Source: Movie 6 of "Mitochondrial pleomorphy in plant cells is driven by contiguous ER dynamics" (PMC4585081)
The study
The authors image living Arabidopsis thaliana seedlings and ask how mitochondrial shape relates to the surrounding endoplasmic reticulum (ER) under different light, sugar and oxygen conditions.

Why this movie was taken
It follows one cell, probably in the hypocotyl of a seedling about a week old, kept for nearly 45 min in low oxygen (submerged under a coverslip) and then exposed to light for five minutes. Green is GFP targeted to mitochondria; red is RFP retained in the ER lumen. The genotype is not stated for this movie, but is presumably the wild-type background carrying both markers. It is a single-panel confocal time-lapse covering nearly 16.5 min. The general methods give 3.79 s between images, but the spacing in this file is uncertain. No clock is printed. Scale bar 10 µm.

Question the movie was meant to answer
What do the mitochondria and the ER do, in shape, movement and arrangement, after the light exposure that follows low oxygen?

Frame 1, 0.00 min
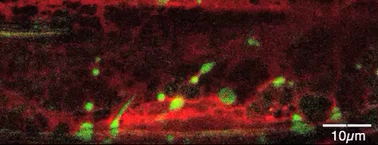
This is the living cytoplasm of an elongated plant cell, probably from the hypocotyl, where cytoplasm usually forms a thin layer and strands around a large vacuole. The mitochondria carry matrix-type GFP and the ER lumen carries RFP. In such cells, actin and myosin normally drive small mitochondria and ER tubules along shared tracks, while mitochondria repeatedly fuse and divide. Low oxygen starves respiration of its electron acceptor, so ATP falls, and both motility and the fusion–division balance can shift. Light probably lets chloroplasts release oxygen and sugar inside the tissue. According to the authors' legend, this cell had formed expanded mitochondria and ER cisternae during hypoxia, and the light exposure came before activity resumed.

The cell starts with a sparse, very uneven mitochondrial population. Many are round, and one disc beside the dense ER is about 3.5 µm across, far wider than the roughly 1 µm typical of plants, with its GFP dimmer in the middle. It could be a swollen or flattened giant mitochondrion, or a tight cluster. Another mitochondrion already draws out a thin tubule several micrometres long, and two more appear joined or closely aligned. The ER is concentrated in a thick, streaked mass along one side, probably expanded cisternae. Elsewhere in this plane it is faint and diffuse, without a clear polygonal network. Unlabelled rounded gaps are probably plastids or vacuole. One frame cannot show motility.

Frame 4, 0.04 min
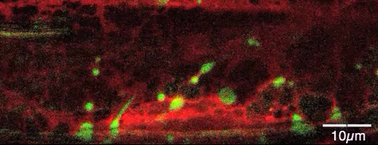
This moment adds nothing about the biology yet, because the picture is the same confocal scan as the first one. Every mitochondrion keeps its place and outline, including the large disc, the thin tubule and the closely aligned pair, and the dense ER mass keeps the same streaks, simply because the cell was not imaged again in between.

The stillness therefore says nothing about whether transport is short of ATP after low oxygen. Each scan is held for several frames of the file, so new information arrives only about every 4 s. In well-oxygenated plant cells, myosin can carry a mitochondrion several micrometres along actin in that time, and in Arabidopsis root hairs mean speeds range from about 0.6 to 4 µm/s (PMC2694364). Whether motility is suppressed here, and whether light restores it, needs the following scans.

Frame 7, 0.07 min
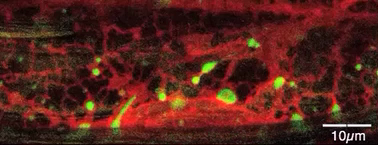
The cell's ER now shows as a continuous cortical network, with tubules enclosing irregular polygons on one side and broad sheets beside the large dark gaps. A network this extensive is unlikely to be built between two successive scans, nominally about 4 s apart. Some mitochondria sharpen while others along the dense ER fade in place, so a slightly different depth is probably in focus, and this is not evidence of a light response.

Mitochondria keep their positions across these two scans, so none was carried far, but two scans say little about motility. The roughly 4 µm giant mitochondrion now appears domed, its flatter, brighter edge lying against the dense ER, which could reflect close apposition or just a different slice through it. The tubule is sharper, about 7 µm long, and the aligned pair is linked by a narrow bridge lined by ER; neither shows new growth or fusion.

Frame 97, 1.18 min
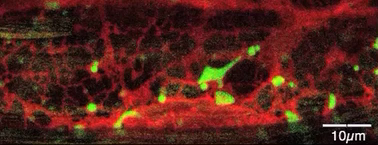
The mitochondria now change shape strongly while most stay near their starting positions. The spindle-shaped mitochondrion first drew a thin tail along the ER strand bordering the large dark gap. At about 0.74 min a blurred GFP body vanished from the dense ER and, in the same scan, one appeared beside the spindle's lower end. Within 10 s it sharpened into the swelling there, and by 1.18 min the mitochondrion was a broad angular sheet about 11 µm long, tail included. Its GFP-filled area grew severalfold, too fast for new growth, so fusion with this incoming mitochondrion is likely, although overlap or flattening into focus is not excluded. The small sphere linked to the spindle stayed distinct.

The same mitochondrion sent out a second arm exactly where an ER strand crossed the gap. The arm reached the giant mitochondrion at about 1.1 min, as the giant drew out a corner, and then withdrew without evident fusion. This is direct evidence that a mitochondrial extension can follow an ER strand.

The straight tubule shortens and bends into a hook. Pointed corners and tails suggest local pulling, probably by actomyosin or ER tethers. The polygonal ER persists while individual strands shift. Recovering ATP could power this, but light's role is untested here.

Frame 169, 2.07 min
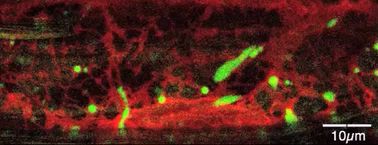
The mitochondria continue to change shape reversibly, apparently under local pulling. Within about 10 s the giant angular sheet drew into a smooth club reaching the small pair at the far end of the ER strand, then held for nearly half a minute. Its thick end then abruptly let go and shortened by roughly 3 µm, becoming broader. That hold and recoil suggest tension released by a lost tether or motor, though none is labelled. The small sphere stayed behind, so its contact did not lead to lasting fusion. Fusion with the far pair remains unresolved.

The hooked tubule contracted, then extended again in a new direction beside an ER strand, reaching about 8 µm. The giant mitochondrion flattened into a spindle along the dense ER, and a small pair on the opposite side separated and shifted, possibly after dividing. Meanwhile the ER kept its polygons while individual strands rearranged. ER tracks or shared actin could guide this, and neither organelle shows an overall shift attributable to light.

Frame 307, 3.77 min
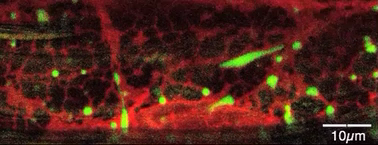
The mitochondria are now redistributing their contents along their length while staying connected. The curved tubule straightened, then within about 17 s became a large basal body and a small far body joined by a very thin GFP thread with a faint bead midway. This shape then held for about 50 s, so the matrix has drained toward the ends without completed division. The ER strands beyond it had already merged into one straight, thick strand in line with the tubule, which suggests shared tension or an actin track, though neither is labelled. A separate small sphere also appeared beside the base; its origin was not seen.

The giant club narrowed and left two round mitochondria at its far end, arguing against lasting fusion with that pair. It then drew out a tail toward one of them, nearly reaching it before thickening again. The domed mitochondrion likewise grew a tail along the dense ER. The small pair moved about 6 µm apart because its larger member travelled, so transport works, but selectively. None of this isolates a light effect.

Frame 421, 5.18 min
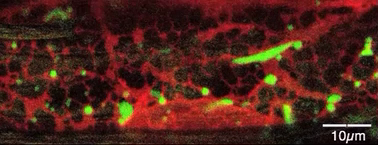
The long, thread-linked mitochondrion has now come apart, probably completing a division. Its GFP thread was still faintly visible at about 4.2 min and was gone by about 4.5 min. The far body then ran several micrometres up the thick ER strand before leaving view, while the base snapped back to a rounded body, was briefly drawn to a point again at about 4.8–5.1 min, and rounded once more. Pulling by a motor could have thinned and snapped the thread, with or without the dynamin-related fission machinery; neither is labelled. The small sphere moved against the base, but fusion is not established.

The pair that parted earlier stays about 6 µm apart. Two other mitochondria, on either side of a plastid-like body beyond the far end of the dense ER, came together instead. The larger one became pointed, travelled about 5 µm along an ER strand and stopped against its neighbour, with both outlines still distinct. The giant club withdrew its tail, re-extended and thickened again, and only in the last several seconds reached the round mitochondrion ahead of it. That may be docking before fusion, but mixing of matrix is not shown.

The straight ER strand now merges into polygons, perhaps relaxing after the far body left, though a focus shift may contribute.

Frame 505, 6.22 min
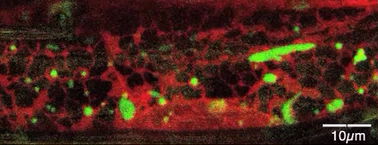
The docking reported last time probably became a fusion. The giant club slid a thin tip past the round mitochondrion by about 5.5 min. Within about 10 s the sphere was replaced by a dimmer lobe continuous with the club, and GFP then became nearly even along a single rod about 15 µm long. That levelling fits matrix mixing after both membranes join, although the sphere slipping under the club is not excluded. The rod has since held together. The pair beyond the far end of the dense ER closed up and rotated together, but still shows two lobes, so it has only docked.

Separation continues too: a triangular mitochondrion at the far edge of the view lost its apical bead, and a sphere of similar size moved away in steps to about 4.6 µm, so the bead was probably carried off.

Elsewhere, the base left by the thread-linked mitochondrion, now a giant at the dense ER's near end, became sharply pointed and then rounded up, suggesting a brief pull. The domed giant of the first minutes meanwhile faded to a dim patch within the dense ER, probably leaving focus. A short tubule extended a thin tail along a plastid-like body from about 6.0 min. The ER polygons persist, with only local rearrangement.

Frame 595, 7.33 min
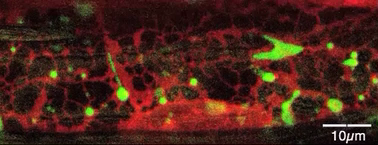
The mitochondria again turn compact bodies into thin extensions, in directions that suggest pulling along defined tracks. The near-end giant, the former base of the thread-linked mitochondrion, was a spindle by about 6.6 min and put out a fine tail along the straight, thick ER strand from about 6.7 min. The tail, with matrix gathered in beads along it, lengthened over half a minute to about 8 µm, and the body rounded and was drawn a few micrometres after it. A motor on shared actin could pull its tip, with ER contacts guiding it; neither is labelled.

The fused rod first shortened and bulged, then abruptly forked, sending a second arm backward in the last 10 s or so. Nearly even GFP across the fork supports one continuous matrix, now probably pulled from several points. The short tubule's tail gained a terminal bead but stays connected, so division is not shown.

The docked pair beyond the far end of the dense ER kept two lobes until about 6.6 min, then became one disc about 3.5 µm across within some 15 s and has stayed single. Its GFP area was conserved, so this is probably a fusion, though overlap is possible. The ER keeps its polygons with local rearrangement.

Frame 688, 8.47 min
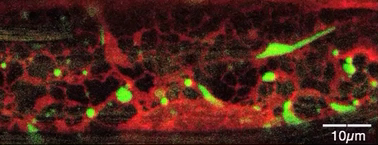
The near-end giant has probably divided. Its tail first shortened, then within one scan at 7.7 min the link was gone: a small oval with a dim centre lay separate on the thick ER strand, while the parent's pointed end snapped back and it rounded. The GFP-rimmed fragment, perhaps a curled tubule or a hollow, cup-like body, paused for over 20 s, then ran about 7 µm along the strand and stretched out. That fits pulling by a motor after release, though a link too thin to see is possible.

Other extensions were reversible. The forked mitochondrion withdrew its backward arm, then shot a tail of about 9 µm forward within some 20 s and held it. The short tubule drew back its bead to become a crescent around a dark, probably plastid-occupied gap, so it did not divide. The disc on the other side of that gap, formed from the docked pair, flattened into a second crescent about 5 µm long. The domed giant of the first minutes, dim within the dense ER since about 6 min, drew out into a long tubule along the ER edge toward a sphere, without fusing.

A large mitochondrion also entered from the side and faded near the cell edge, probably leaving focus. The ER thickened into a bright arch near the mitochondrial cluster at the far edge, but its polygons persist.

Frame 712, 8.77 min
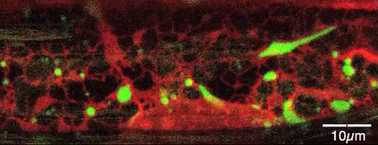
Most mitochondria hold their shape over these 18 s, and the main changes are a relaxation and local ER remodelling. The crescent-shaped mitochondrion beside the plastid-like body at the far end of the cell shortened from about 5 to 4 µm and thickened into an oval, mostly within the first 6–10 s. It drew in while its small neighbouring sphere stayed distinct, which fits release of tension better than fusion. Just above it, the arched ER around that dark body broadened into a continuous band, possibly a sheet spreading or ER sliding into focus.

The fragment that ran up the thick ER strand vanished almost at once, probably by continuing along it or leaving focus. The long-tailed mitochondrion kept its roughly 9 µm extension nearly unchanged, so it is probably anchored or held under balanced pull. Late on, a thin, weak GFP line appeared along the near edge of the dense ER, perhaps a fine tubule whose origin was not seen.

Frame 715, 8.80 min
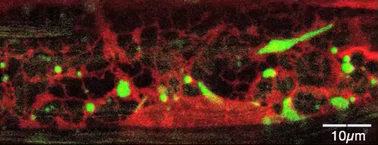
The clearest activity is a fine mitochondrial tubule running along the near edge of the dense ER. The weak GFP line noted last time is now crisper and about 4 µm long. It has advanced roughly 2–3 µm along its own axis, toward the near-end giant, beyond the shift of about half a micrometre shared by the whole cell. Its leading end lies along the ER strand rising from the dense mass, so it is probably being carried by myosin on actin that runs beside that strand, although neither is labelled. These are successive scans, nominally about 4 s apart, which gives around 0.6 µm/s. In Arabidopsis root hairs mean speeds range from about 0.6 µm/s near the tip to 4 µm/s in fully grown hairs (PMC2694364), so this is a modest pace. Part of the apparent advance could be the tubule tilting into focus.

The near-end giant became only slightly more angular, and the long-tailed mitochondrion kept its extension. Transport of a thin mitochondrion thus coexists with nearly stationary large ones, again pointing to selective motility. The ER polygons persist.

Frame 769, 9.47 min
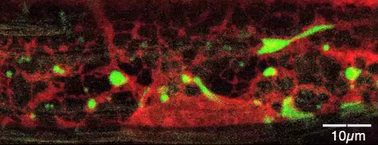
The mitochondrial pair beneath the bright ER arch has probably fused. Its notch filled within about 7 s, leaving one GFP-filled oval by 9.03 min, although overlap is possible. That body then stretched into a spindle nearly 5 µm long, recoiled to a sphere, and now points toward a dark, plastid-like body, so it still seems to be pulled locally. A tiny bead below it was visible from the start, so it is not evidence of division.

The long-tailed mitochondrion holds its length near 18 µm, but in the last 10 s or so its neck narrowed and its rear end notched. Matrix has probably shifted into body and tail, without separation. On the opposite side, a small bead travelled about 3 µm to dock against another mitochondrion.

The fine tubule advanced about 2 µm more, almost all in the next scan, before stalling, so its run was brief. The ER arch broadened into a sheet-like band above the fused body, while the thick strand narrowed. Polygons persist.

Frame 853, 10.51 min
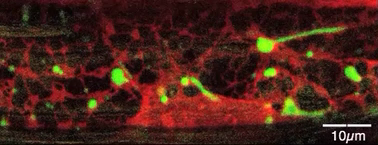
The long-tailed mitochondrion nearly pulls into two, then relaxes without dividing. By about 10.0 min its neck had thinned to a faint thread and matrix GFP had collected in a second swelling along the tail. The whole organelle stretched from roughly 18 to 22 µm by 10.16 min. Over the last 20 s the swelling spread back into an even tail, the tip withdrew about 3 µm and the body rounded. A thread-linked shape can thus reverse, probably when tension at the tip falls, so constriction alone does not commit this mitochondrion to division.

The fused body beneath the arch extended its point, bent around a small plastid-like body and settled as a single rod, strengthening the case for fusion. The former short tubule, now triangular, lengthened its tail beneath the larger plastid-like body it had curved around. The stalled fine tubule moved onto the strand leading to the near-end giant, then slid alongside it without evident fusion.

The ER band has thinned and the thick strand above the giant has faded, by remodelling or leaving focus; polygons persist.

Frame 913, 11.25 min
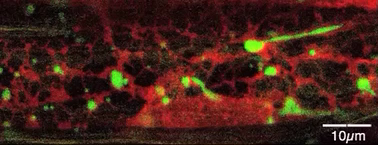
The long-tailed mitochondrion is stretched again, this time from its body end. Its tail tip stayed nearly fixed while the body became a spindle with a pointed rear and moved about 4 µm away by 11.0 min, lengthening the whole organelle from roughly 18 to 22 µm. The neck thinned and matrix GFP collected farther along the tail. In the last 15 s the body rounded and recoiled by more than 1 µm, still connected. This supports opposing pulls on a mitochondrion anchored at its tip, probably by actomyosin.

The fine tubule left the giant mitochondrion and ran about 4 µm up the ER strand within some 7 s, then disappeared from view, so their contact was transient. The giant briefly elongated toward the same side, then rounded. The rod near the far-end plastid compacted, and only in the last 7 s put out a new tail.

The ER gathered around the long-tailed body and thickened into a band along the large gap behind it, while polygons persist. Shared tracks could link the two, but focus may contribute.

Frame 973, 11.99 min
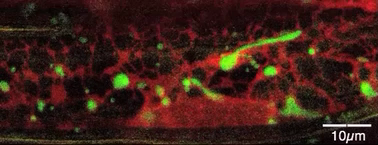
The long-tailed mitochondrion lets go at its tip and then travels as a whole, so the "anchored" end was only a temporary hold. Within a single scan the tip withdrew some 3 µm and swelled into a bulb while the body stayed put, consistent with release of a stretched tether and matrix flowing back. The body then became a spindle with a pointed rear and moved along the existing ER band bordering the large gap. Until about 11.6 min the tail followed by nearly 5 µm and length stayed near 18 µm, which looks like towing, probably by myosin on actin beside the ER. The tail tip then held again, so the last part of the body's 6–7 µm run stretched the organelle to about 20 µm. The point at the gap's edge finally gave way, and the body rounded up.

Bright ER now surrounds the relocated body, suggesting that ER moved with it or shares its track. Fine ER strands across the gap rearranged, and the wider polygons persist. The triangular mitochondrion withdrew its tail by about 2 µm late on. Most other large mitochondria barely moved.

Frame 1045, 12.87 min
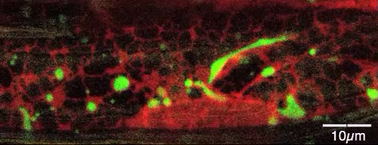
The long-tailed mitochondrion resumes its advance around the large gap, and its rear holds again. The tail tip first withdrew by about 2 µm, then stayed nearly fixed. From about 12.3 min the round body flattened into a spindle, and its pointed front advanced some 3–4 µm along the bordering ER, bending around the corner. Total length rose from about 17 to 21 µm, and by 12.7 min the neck had thinned while matrix GFP pooled in body and tail. This is stretching, probably by actomyosin pulling the front against a hold behind. The front stops just short of the tubule along the dense ER, the one drawn out from the original domed giant, with no fusion.

The ER strands crossing the gap disappeared one after another, leaving one open space with thicker borders. They probably merged into those borders, and the nearby oval mitochondrion now aligns with one.

The triangular mitochondrion withdrew its tail, and a tubule about 5 µm long appeared near the opposite end, origin unseen. The near-end giant stayed round and still.

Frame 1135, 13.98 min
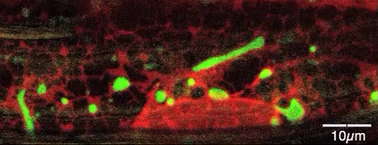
The long-tailed mitochondrion loses its hold at both ends, recoils, and is then pulled out along a new path. Its front curled farther around the gap and came very close to the tubule along the dense ER at about 13.0 min, then withdrew without evident fusion. The tail tip retracted and broadened, and total length fell from roughly 21 to 13–14 µm by 13.4 min. A new point then formed and extended away from the gap, giving a straighter, more even rod of about 16 µm. This fits release of tension followed by actomyosin pulling on another track, with matrix redistributing again.

The dense-ER tubule, once the domed giant, compacted from over 7 µm to an oval of about 4 µm, most abruptly between about 13.4 and 13.6 min, so giant, thin and compact forms interconvert in one mitochondrion. The near-end giant was drawn to a sharp point at 13.5–13.6 min and rounded again within one scan. The opposite-end tubule instead reached nearly 10 µm, though focus may contribute. The triangular mitochondrion lost its apex and now bends a side tail around a plastid-like body.

ER has spread broadly between the rod and the dense mass, perhaps as sheets, while the gap stays open.

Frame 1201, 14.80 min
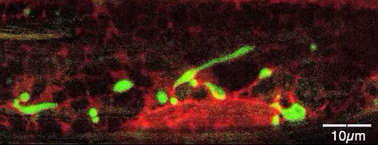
The long mitochondrion is again stretched, led by the end facing the dense ER. Its front narrowed to a point and advanced about 5 µm along an ER-lined path, bending around a plastid-like body, while its rear followed by only about 2–3 µm. It lengthened from roughly 16 to 18 µm, and matrix GFP pooled behind the front, leaving the tail thinner and dimmer. This fits actomyosin pulling on the front against drag or a hold behind. The front slowed after about 14.4 min and passes a small sphere without evident fusion.

The opposite-end tubule contracted into a triangular body by 14.66 min, then shot an arm along the cell axis within some 8 s, so it switched direction, not just length. Two small mitochondria travelled about 4 and 7 µm and docked against neighbours; both remain distinct. The compacted former domed giant became pointed again late on.

The outer ER polygons faded broadly, along with out-of-focus mitochondria, while the dense ER kept its brightness, so this probably reflects focus rather than ER loss.

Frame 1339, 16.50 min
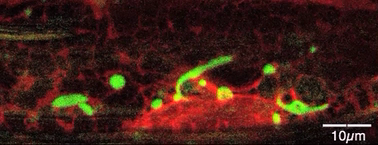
Large mitochondria again switch between rounded, stretched and travelling states, each at its own time. The opposite-end tubule straightened into a rod about 12 µm long by 15.5 min, then moved several micrometres along the cell axis. Its rear travelled about 8 µm and its front only about 4 µm, so it shortened to under 9 µm and thickened as it moved. A small pair ahead of it had merged into one oval by 15.6 min, probably by fusion, and now touches the rod; the notch between them means joining is not established.

The near-end giant was drawn into a sharp spike from about 15.2 min and snapped back to a sphere within one scan at 15.9 min, a clear sign of tension suddenly released. The long mitochondrion's tail tip withdrew by about 5 µm while its front curled around the plastid-like body to reach a bead. GFP became more even, consistent with falling tension. The former domed giant rounded up. The thick body beneath the larger plastid-like body flattened into a crescent at about 15.7–15.8 min and put out a thin arm.

Some ER polygons sharpened again at the far end of the cell, but most of the outer network stayed faint, so focus is still only the likeliest explanation. By the end, mitochondrial remodelling is vigorous, but without a control it cannot be attributed to light.

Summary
In this plant cell, mitochondria probably change shape as ER contacts or actomyosin pull on, hold and release them, while fusion and fission change their connections. Only mitochondrial matrix and ER lumen are labelled, so the force generators are inferred.

The cell began with few, mostly compact mitochondria, including one domed giant 3–4 µm across. By 1.18 min, one mitochondrion had probably absorbed a body rising from the dense ER and become a broad sheet about 11 µm long, sending an arm along an ER strand. Others then drew out tails, recoiled and rounded up. A thread-linked mitochondrion probably divided at 4.2–4.5 min. Its base became a second giant that probably shed a fragment at 7.7 min and snapped back. Probable fusions followed contact at about 5.6, 6.7, 9.0 and 15.6 min. From about 8 min, one long mitochondrion alternated between stretching to about 22 µm, recoiling to about 13 µm and being towed. By 16.50 min, rods, a crescent and spheres coexisted.

The ER kept its dense mass and polygonal network while strands merged, disappeared or broadened locally. Outer polygons faded late and only slightly returned, probably through focus.

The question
The movie answers this partly. During this recording, mitochondria repeatedly extended, retracted, travelled and probably fused or divided. Conversion between shapes was reversible: the domed giant became a long tubule by about 8 min, an oval by 13.6 min and a round body at the end. There was no uniform change to one form. The share of mitochondrial area that changed from scan to scan was already as high in the first minute as later and did not rise, so the movie shows activity that had resumed rather than its onset. The ER remodelled locally, and many tails followed ER strands, supporting coordination between the organelles but not showing which leads.

The movie does not show that light caused this. According to the authors' legend, the five-minute light exposure came before the resumed activity. There is no identified pre-light period or dark control, only one cell is followed, and focus changes. The paper's Movie 3, from another cell after hypoxia and light, shows a similar stretched mitochondrion dividing at thin necks and its pieces rounding, so such breakage is not unique to this cell. Recovering oxygen, photosynthetic sugar, direct light signalling or continuing stress are all possible.

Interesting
First, similar thread-linked shapes had different fates: one mitochondrion separated by 4.5 min, while another thinned at 10.0 min and recovered by 10.5 min. Constriction may therefore remain reversible until fission machinery acts. I am fairly sure of the recovery, less of true division. Labelled DRP3 and outer membrane, with photoactivated matrix GFP, would test this.

Second, holding ends let go abruptly: the long mitochondrion's tip withdrew 3 µm in one scan (11.3 min), and a giant drawn to a spike snapped round in one scan (15.9 min). Large bodies often stayed put while small ones ran. Temporary tethers and size-dependent drag could set shape. I am moderately confident. Actin and ER-contact markers, laser cutting of a tail, and myosin mutants or latrunculin would separate these forces.

Third, mitochondria bent around plastid-like bodies (8.47, 10.51 and 16.50 min). This might aid oxygen or metabolite exchange, or just reflect crowding. The bending is clear, but plastid identity and function are uncertain. Chlorophyll imaging, contact duration in light and darkness, and a photosynthesis inhibitor would help.

